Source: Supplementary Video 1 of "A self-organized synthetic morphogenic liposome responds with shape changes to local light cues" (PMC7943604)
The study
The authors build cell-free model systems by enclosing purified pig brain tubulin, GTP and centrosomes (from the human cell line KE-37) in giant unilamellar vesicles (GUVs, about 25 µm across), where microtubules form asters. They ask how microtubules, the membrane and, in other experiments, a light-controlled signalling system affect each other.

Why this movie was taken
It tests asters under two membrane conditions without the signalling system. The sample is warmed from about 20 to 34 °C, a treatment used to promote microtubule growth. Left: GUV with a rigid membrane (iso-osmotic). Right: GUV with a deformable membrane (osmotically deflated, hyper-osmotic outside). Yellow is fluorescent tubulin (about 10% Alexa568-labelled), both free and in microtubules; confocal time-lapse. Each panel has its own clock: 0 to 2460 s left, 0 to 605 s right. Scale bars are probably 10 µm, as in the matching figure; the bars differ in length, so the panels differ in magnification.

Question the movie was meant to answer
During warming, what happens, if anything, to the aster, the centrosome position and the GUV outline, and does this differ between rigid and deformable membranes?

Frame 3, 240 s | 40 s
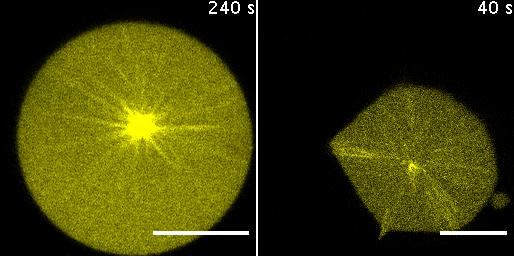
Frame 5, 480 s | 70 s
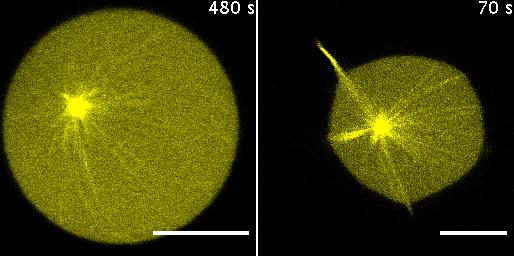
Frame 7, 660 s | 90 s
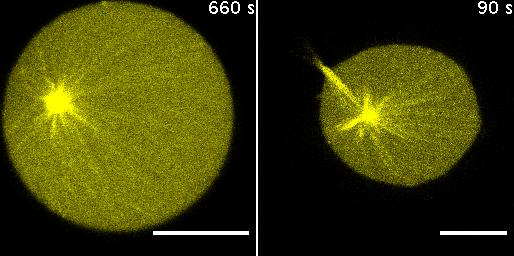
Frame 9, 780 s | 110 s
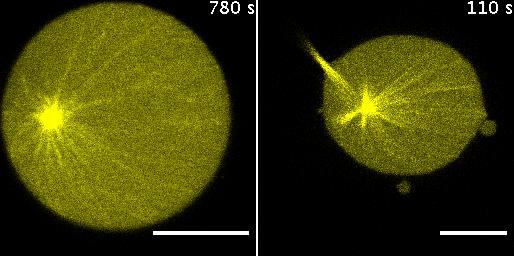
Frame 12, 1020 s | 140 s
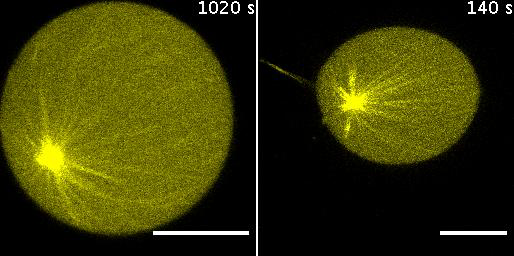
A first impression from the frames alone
Many membrane corners coarsen into few tubes and then into one polar axis. Seen: at 20-40 s the rim has several corners, some with fibres reaching them. At 60 s there are two tubulin-filled spikes plus a bundle-filled corner. By 80-120 s one long spike dominates, and by 230-240 s the vesicle is a lemon with one end by the centrosome and the other opposite. A roughly radial aster would favour many similar protrusions. Established: a membrane tube costs less per microtubule when shared, so neighbouring tubes can merge or compete. Inference: protrusions compete for spare membrane and for fibres, so an aster without polarity cues becomes a polar shape. The notes describe individual tubes but not this overall loss in number. One section may miss tubes out of plane.

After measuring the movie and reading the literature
Vesicle corners reduce to one polar axis
In the one soft artificial cell in this movie, a growing star of microtubules first makes several corners and then a shape with two opposite ends, which the paper already describes, plots and models.

What could not be tested comes first. One plane and a tubulin label cannot count tubes in 3D, fibres per tube or membrane area, so no mechanism is tested here. The one test possible, looking for long tubes that fuse, found none in plane.

The shape change itself is real in the one soft vesicle shown. At 20 s it has four clear corners and a doubtful fifth beside the scale bar; at 240 s it has two, 168 degrees apart. Five-fold shape falls, two-fold shape grows about fourfold, and eccentricity rises from 0.35 to 0.62. The centrosome moves from the centre to three quarters of the way to the left pole. The rigid vesicle stays round by eye. The same corner detector does give false corners there, but nearly all lie by the scale bar and frame edge; elsewhere they stay below 1.3 px against 6 to 10 px at the final soft poles.

The path is less tidy than 'many to few to one axis'. Strong corners drop to none or one at 140-160 s, partly because the left tube is then too thin to detect, and return to two as the right pole sharpens. The dominant spike blurs and a thinner neighbour replaces it at 130 s. The left bundle pulls back from the membrane. A third tube appears briefly at 320 s, first as haze. Spikes also drift in one direction, so some of the tube count is rotation or focus.

The best explanation is the authors': corners capture neighbouring microtubules, thicken and deprive other sites, while pushing decentres the centrosome. One weak pair of right-hand corners appears to converge here, and the second vesicle in Supplementary Fig. 1f shows converging ridges more clearly. Decentering could do more of the work; both change together in a single vesicle, so their order is unknown. Competition for membrane is plausible and untested.

The paper reports the finding outright. Its text says transient protrusions converged to a single one at the opposite pole by coalescence and decentering. Fig. 1d plots this vesicle, and simulations reproduce it. The authors cite this coalescence in peer review as evidence for capture.

Verdict: confirmed, and a central result of the source's first figure. What is left is one small doubt from one vesicle, whether tubes here fuse or are lost and replaced. Fast 3D imaging with a membrane dye would settle it. Score low.

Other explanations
(a) Centrosome decentering as main driver: near one wall, fibres point to the far pole and other corners lose support. For: offset reaches 0.50 by 120 s while corners disappear. Against: both change together, order unresolved, n = 1. About 25%. The paper includes it as a recursive partner.
(b) Competition for spare membrane or tension (the reader's inference). For: physically plausible. Against: no test here; tubulin label, one plane; section area stays near 18,000 px apart from 17,132 at 0 s, which is not membrane area. About 10%.
(c) Rotation or tilt of tubes through the section. For: blurred tubes; spike drifts 130 to 158 deg and the lower one 262 to about 278 deg, the same direction, so some rotation is likely. Against: rotation in plane cannot turn mode 5 into mode 2. Tilt in 3D cannot be excluded. About 10% as the whole account, probably part of the tube count.

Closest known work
Nearest: PMC7943604 (source, opened): same vesicle, same sequence, plotted and modelled. Left as new: only the one-by-one loss or replacement of tubes in this vesicle, and the untested membrane-competition idea.
PMC4934920 (passages opened): simulated actin filaments bundle through the membrane into one tube; same attraction, but actin, small scale, no aster.
PMC12709404 (passages opened): simulated active filaments in vesicles; tubes emerge and retract at equal rates; no settled axis.
PMC12078856 (passages opened): microtubules in hybrid vesicles with spikes; cites the source; no coarsening in passages read.
PMC5039690 (abstract only): active particles polarise 2D vesicles.

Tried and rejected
First corner count: replaced, because it dropped real spikes near the image edge and kept debris. Rigid control with the same detector: found false corners near the scale bar and frame edge, clean elsewhere. Outside-tube ring: unreliable for thin, blurred or clipped tubes; its bright sectors in the rigid panel are edge effects. In-plane rotation of a fixed set: rejected by the mode change. Centrosome tracking fails after 530 s, outside the claim. Fusion of long tubes: sought at 110-140 s, not seen.

